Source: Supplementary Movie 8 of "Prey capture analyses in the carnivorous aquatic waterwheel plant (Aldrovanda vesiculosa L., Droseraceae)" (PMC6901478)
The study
The authors place single open snap-traps, cut from an Australian ecotype of this aquatic plant, in small water-filled cuvettes with live water fleas (Daphnia longicephala), and film encounters between trap and animal at high speed through a horizontally mounted stereomicroscope. A trap has two convex lobes joined by a midrib, with infolded toothed rims. Each lobe has a central three-layered region and an outer one-layered region, separated by an enclosure boundary. Trigger hairs sit inside. The water flea swims with its long second antennae and has a tail spine.

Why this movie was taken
It is one of 14 recorded encounters (number 8), with unlabelled, untreated specimens. The animals were 4 days old, at about 7 per ml, at 24 °C. Single greyscale view, no fluorescent markers; the petiole is fixed in modelling clay. Recorded at 1,000 frames per second (1 ms per frame), played at 20; 251 frames, about 250 ms. No printed clock. Scale bar 1 mm.

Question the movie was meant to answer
How do the trap and the water flea each move during the encounter, and what becomes of the animal?

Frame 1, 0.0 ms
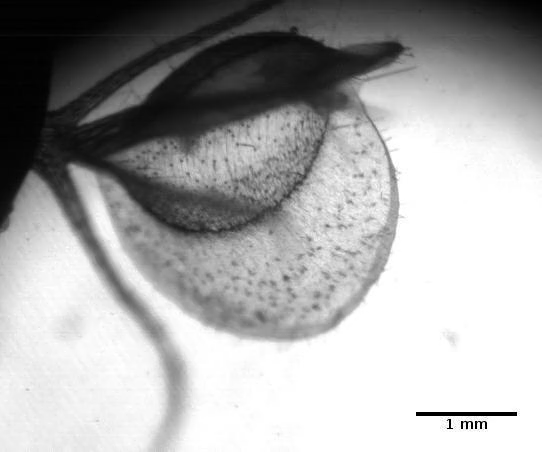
The trap is open and primed, its two lobes held apart along the midrib, and a water flea is probably already between them. One lobe lies nearly face-on. Its gland-studded central region, three cell layers thick, ends at the dark arc of the enclosure boundary, and beyond it the thin one-layered region, dotted with scattered glands, runs out to the infolded rim. The other lobe is seen nearly edge-on, so it looks dense. Fine hair-like lines within the trap, one of them kinked over the central region, are probably trigger hairs, and the long processes beside the trap are bristles from the petiole.

Through the translucent middle of the dense lobe, a darker mass with an uneven edge fills the half away from the petiole, and a grey part of it emerges beneath the lobe's edge. It is probably the animal's body, and the thin straight line projecting past the far end of the trap its tail spine, so the head would point inward. One still frame cannot prove this.

From other work, bent trigger hairs start an electrical signal; motor zones flanking the midrib change turgor and release pre-stress, and the midrib bends (PMC8150269), shutting the lobes within 20 to 50 ms (PMC7671111). The trap then narrows into a digestive pocket. Nothing here shows that a hair has been triggered, and a still frame cannot exclude a stimulus already under way.

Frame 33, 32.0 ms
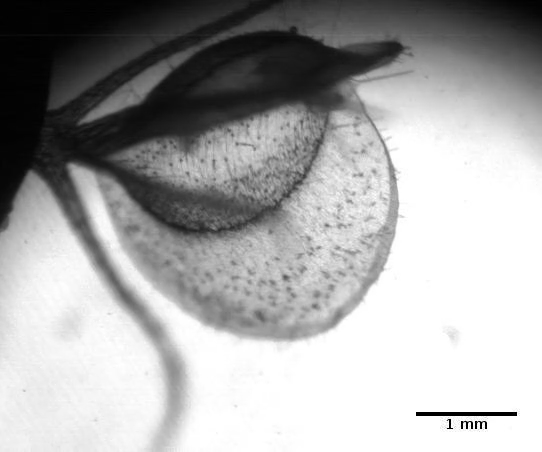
The trap stays open and primed while the water flea inside it begins a slow movement. Over these 32 ms the midrib does not bend, the lobes come no closer, and the enclosure boundary, rim and kinked trigger hair hold their positions. Since closure, once triggered, takes only tens of milliseconds in other recordings, the motor cells have probably not yet lost turgor, though an action potential would be invisible here.

The thin straight line beyond the far end of the trap tilts by about 3° and its tip sinks by roughly 0.04 mm, while the neighbouring rim hairs stay still. The dark mass seen through the dense lobe moves with it: its inner edge and its free outer margin each shift about 0.04 mm toward the petiole. Mass and line moving as one unit favour a water flea with its body between the lobes and its tail spine pointing out of the trap; a plant hair stirred by water would not carry the mass with it. The animal is shifting at only about 1 mm per second, far too slowly for a power stroke of the antennae.

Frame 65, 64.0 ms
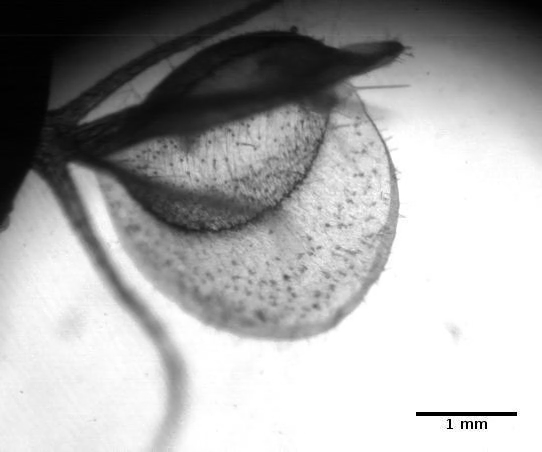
The water flea is tipping its body between the lobes, while the trap stays open and primed. The tail spine keeps swinging the same way, turning through roughly 8° as its tip sinks by about 0.14 mm. That is around 4 mm per second, faster than before but smooth, with no jerk to suggest an escape stroke. The spine's visible inner part sinks too, by a little over half as much, so the animal is shifting as well as turning. The part of the body that emerges beneath the dense lobe's edge draws back another 0.04 mm toward the petiole, and the mass seen through the lobe changes outline, as expected if body and spine rotate together. Separate antennae or limbs cannot be told apart within this silhouette.

The midrib, enclosure boundary, rim and kinked trigger hair hold still, so there is no sign that the motor cells have lost turgor. An animal moving slowly between the lobes has evidently not closed the trap yet; probably it has not bent a trigger hair enough, although contact behind the dense lobe would be hidden.

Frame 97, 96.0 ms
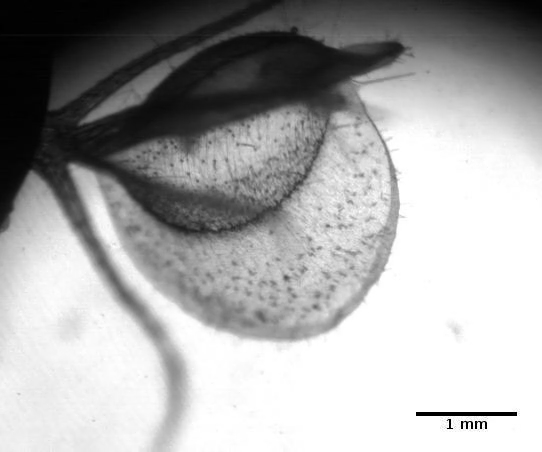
The water flea reverses its rocking and moves slightly faster, while the trap stays open and primed. The tail spine's turn fades over the first 10 ms or so, then the spine swings back the opposite way through about 9°. Its tip rises by about 0.12 mm and shifts outward by about 0.05 mm, mostly in the last 16 ms, at about 6 mm per second. The spine's inner end rises too, while nearby rim hairs stay still, so a plant hair stirred by water is now very unlikely.

The body reverses with the spine: its free part beneath the dense lobe's edge spreads outward again by about 0.06 mm, and the silhouette seen through the lobe changes shape again. Spine and body therefore rock as one piece. A weak antennal beat, or limbs pushing against the trap wall, could tip the animal this way, but no stroke can be seen and the cause is a guess. The midrib, enclosure boundary and kinked trigger hair hold still, so this movement has not yet produced visible closure.

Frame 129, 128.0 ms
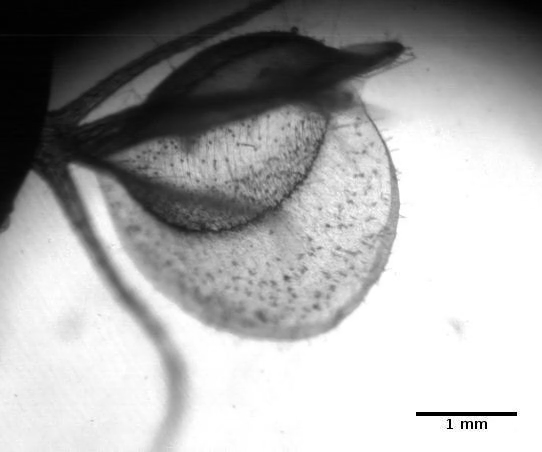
The water flea is finishing its rocking movement and slowing, while the trap stays open and primed. The tail spine continues the swing begun in the last interval: it turns through about 11° and its tip rises by about 0.16 mm until it lies close beneath the pointed end of the dense lobe. The tip covers over two thirds of that distance in the first 16 ms, at 6 to 7 mm per second, then slows to less than half that speed. This fading swing fits a small animal whose push has ended and whose motion viscous water damps, with no sign of a renewed escape stroke.

The body turns with it. Its free part beneath the dense lobe's edge becomes darker and more rounded and shifts outward by about 0.06 mm, while the silhouette behind the lobe clears from the side nearer the trap's back, letting light through where the body had blocked it. The body has therefore rocked away from that wall, although its separate parts remain unclear.

The spine may be near the rim hairs, but contact cannot be judged in this view. The midrib, enclosure boundary and kinked trigger hair hold still, so closure has not visibly begun.

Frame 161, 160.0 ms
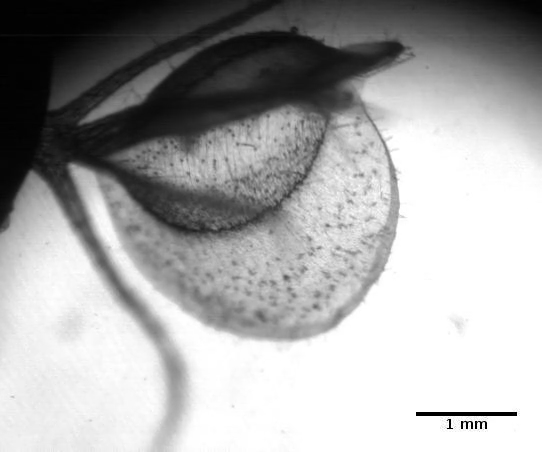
The water flea has almost come to rest inside the trap, which stays open and primed. The tail spine keeps its place close beneath the pointed end of the dense lobe, with no further swing as large as the earlier ones. The body's silhouette behind the lobe and its rounded free part beneath the lobe's edge also stay put. The animal has probably coasted to a stop, since at this size viscous drag ends movement soon after thrust stops.

The midrib, enclosure boundary, rim and kinked trigger hair hold their positions, about 45 ms after the faster rocking ended. The movie alone cannot say whether that rocking bent a trigger hair: the contact would lie behind the dense lobe, and the delay between stimulus and visible motion is not known for this trap. With the prey between the lobes and no sign of an escape stroke, the encounter remains undecided.

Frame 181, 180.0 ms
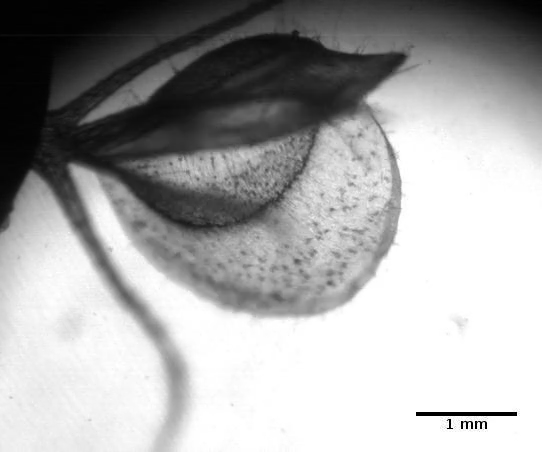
The trap has fired: both lobes start to move at about 173 to 174 ms, after trap and water flea had stayed almost still. The motor cells have probably lost turgor, letting the midrib bend and stored elastic stress drive the lobes. Their joint start fits other work, in which the midrib couples the lobes so that they always move in synchrony (PMC8150269). The movement accelerates: the face-on lobe's rim travels less than 0.1 mm by 177 ms, then about 0.16 mm in the next 3 ms, roughly 50 mm per second. That lobe foreshortens as it swings, while the dense lobe rotates and sweeps over the upper central region, hiding the kinked trigger hair.

No escape stroke precedes the closure. The body's free part beneath the dense lobe's edge is being covered, while the silhouette behind the lobe still shows the animal between the lobes. The tail spine keeps its slope and moves outward by roughly 0.06 mm, as the lobe's rim and rim hairs sweep away from it, so it is not one of those hairs. The closing lobe or the water it moves may be pushing the animal.

The trigger remains unseen. The earlier rocking could have acted after a delay; a hidden later contact would also fit.

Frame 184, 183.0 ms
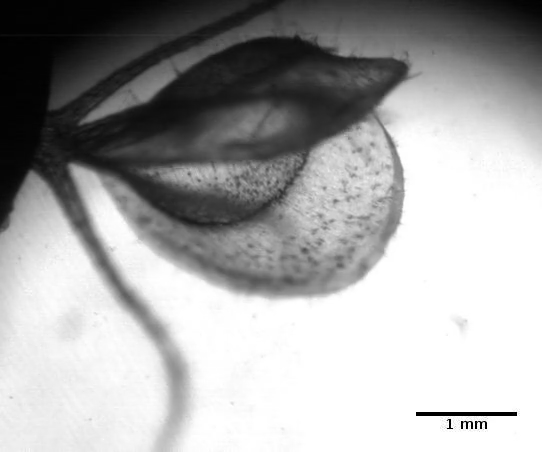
The trap is in its fast closing phase, with both lobes swinging toward each other around the water flea, which makes no visible escape stroke. The face-on lobe's rim rises another 0.19 mm in 3 ms, about 60 mm per second. Its steps are similar from one millisecond to the next, so the early acceleration has levelled off, perhaps because water drag now balances the drive from motor-cell turgor loss and released elastic stress. The enclosure boundary rises far less than the rim, as expected if the lobe rotates about the midrib and its far margin travels furthest.

The dense lobe turns too: its lower edge sweeps across the face-on lobe, by 0.1 to 0.15 mm. Toward the far end, edge and opposite rim thus approach each other in this view at about 100 mm per second. A paler window has opened within the dense lobe, probably because light now passes through its thinner face; the line inside could be a trigger hair or part of the animal, while the dark area beside the window lies where the body was.

The lobe's pointed end covers most of the tail spine, leaving a short straight stub with the same slope outside. The spine tip sinks together with the lobe, which fits prey being enclosed tail-out.

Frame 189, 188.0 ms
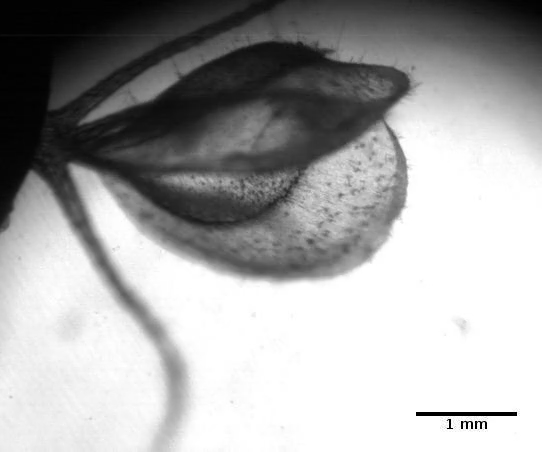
The trap is still closing but has passed its fastest phase. The face-on lobe's rim rises about another 0.17 mm in 5 ms, averaging some 35 mm per second against about 60 before, and its steps shrink to 15 to 20 by the end. Water drag, resistance from water squeezed out between the lobes and dwindling elastic stress could all slow it; foreshortening as the lobe turns may exaggerate the effect.

The dense lobe keeps turning the other way. Its lower edge advances by less than 0.1 mm near the petiole but by 0.15 mm or more toward the far end, while the enclosure boundary hardly moves, so rotation about the midrib continues. The lobe's upper outline near the far end also sinks, by nearly 0.1 mm. Much of the thin outer region remains exposed, and the rims have not visibly met.

Through the dense lobe's pale window, the fine line keeps its place and dark points appear at one end, beside the darker area where the body lies. They could be limbs of the water flea, or the line could be a trigger hair. A short, straight stub of the tail spine still sticks out among the rim hairs. No escape stroke is visible, and the animal is being enclosed, but capture is not yet proven.

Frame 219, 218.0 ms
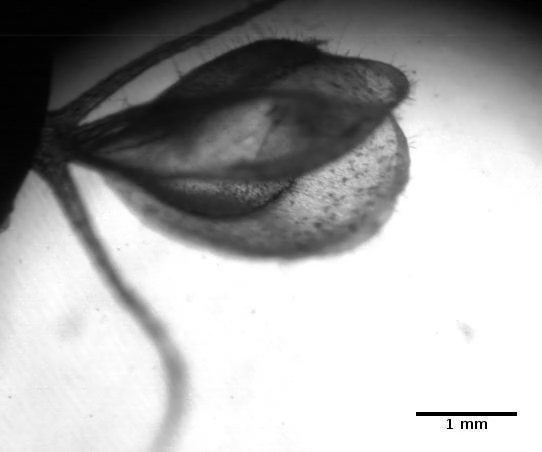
The snap gives way to a rebound: the whole trap sways on its attachment while its lobes go on closing more slowly. From about 190 to 203 ms the dense lobe's edge and upper outline, the enclosure boundary and the face-on lobe's rim all move the same way, the upper outline near the far end by about 0.13 mm. By 216 ms the sway has reversed: that outline sinks back by about 0.08 mm, and the face-on rim, after a total rise of about 0.2 mm, slips back by about 0.02 mm. Such a damped swing probably comes from the closing lobes' momentum and the water they push, acting on a flexible attachment, so the rim's brief renewed rise at 15 to 20 mm per second is not all closure.

The gap between the dense lobe's edge and the opposite rim shows the closure itself. Toward the far end it narrows by nearly 0.2 mm up to 203 ms, about 12 mm per second, and by another 0.1 mm up to 216 ms. The fast phase is over, probably because most of the midrib's elastic stress has been released and water between the lobes resists.

The fine line and dark points persist beside a darker area, probably the water flea's body, and a stub of the tail spine stays at the far tip. No animal is seen leaving.

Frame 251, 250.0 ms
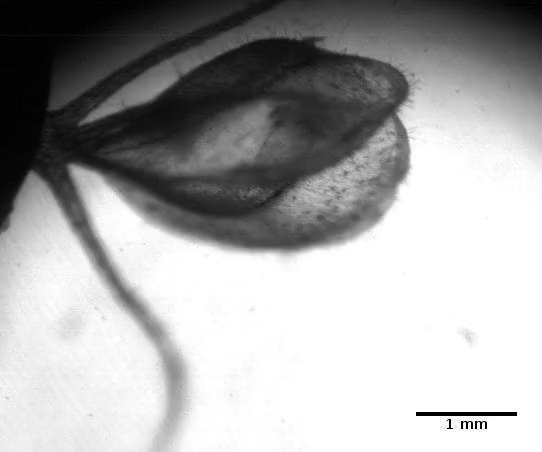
The trap has gone from snapping to slow tightening. The face-on lobe's rim rises about another 0.1 mm, mostly in the first 20 ms, averaging only 3 to 4 mm per second against about 60 at the peak, and is almost still after about 242 ms. The enclosure boundary rises less than half as far, and the dense lobe's edge advances by about 0.05 mm. The gap between that edge and the opposite rim narrows by about 0.15 mm, so the lobes are still approaching. The trap's sway has nearly died out, leaving shifts of only a few hundredths of a millimetre. Probably the midrib is relaxing its last stress as water drains from between the lobes. In other work, trap narrowing after the snap uses both hydraulics and continued elastic release (PMC8150269), but a pressing together of the thin outer regions cannot be recognised here, and much of that region remains exposed.

The fine line, the dark points and the darker area that is probably the body stay put in the pale window, so there is no visible struggle, and a thin stub of the tail spine remains at the trap's far tip. No water flea leaves, and no escape stroke was seen before or during closure. The animal has almost certainly been enclosed, in line with the study's listing of this encounter as a successful capture.

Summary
The snap-trap stores elastic energy and waits for a mechanical stimulus. From other work, bent trigger hairs start an electrical signal, motor zones beside the midrib change turgor, and the midrib bends to swing both lobes shut together (PMC8150269). Here the trap stayed open until about 173 ms with a water flea almost certainly already between its lobes: a dark body seen through the near lobe, with its tail spine pointing out of the trap. Body and spine rocked together, slowly one way until about 72 ms, then back, fastest between about 80 and 112 ms (roughly 6 to 7 mm per second at the spine tip). The animal was nearly still by 130 to 160 ms.

Closure began at about 173 to 174 ms. The face-on lobe's rim peaked near 60 mm per second at about 180 to 183 ms and slowed to 15 to 20 by 188 ms, so the fast phase lasted about 15 ms. The whole trap then swayed back and forth as a damped rebound while the lobes went on closing at about 12 and later about 6 mm per second; most motion had faded by about 242 ms. The rim rose nearly 0.9 mm in total and the enclosure boundary about 0.2 mm, as expected for lobes rotating about the midrib. The triggering contact was never seen.

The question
The movie answers most of it. The trap is open through 160 ms, closes rapidly at 180 to 188 ms, and tightens slowly to 250 ms. The animal only rocked gently inside the open trap (compare 0, 64, 96 and 160 ms), and no power stroke or escape was visible before or during closure. Its antennae and limbs were never clearly resolved, so a small hidden stroke cannot be excluded. After closure a dark mass remained where the body had been, a stub of the spine stayed at the far tip, and no animal left by 250 ms. The study lists this encounter as a successful capture, which agrees. The frames do not show that both rims sealed.

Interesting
First, closure began about 60 ms after the fastest rocking ended, once the animal was nearly still. The trap may respond after a delay or sum several stimuli, or a later contact may have been hidden. Confidence in a causal link is low. Bending single hairs with a micro-probe while recording action potentials would test it.

Second, the snap had a brief peak, and then the whole trap rebounded: both lobes moved one way together until about 203 ms, back until about 216 ms, and slightly forward again. The rebound is clear; its cause, momentum of lobes and water acting on a flexible attachment, is a guess. It means that one rim's speed mixes closing with swaying, whereas the gap between the lobes shows closure that slows without stopping. Filming traps held at the midrib, in water of different viscosities, could separate the two.

Third, the visible width of the thin outer region shrank by roughly 60 percent, far more than the boundary shifted. Rigid rotation could explain this, and other work reports that the lobes keep their curvature while snapping (PMC8150269), but the one-layered tissue might also bend at the enclosure boundary. Confidence in bending is low. Tracking surface markers in three dimensions would distinguish them.

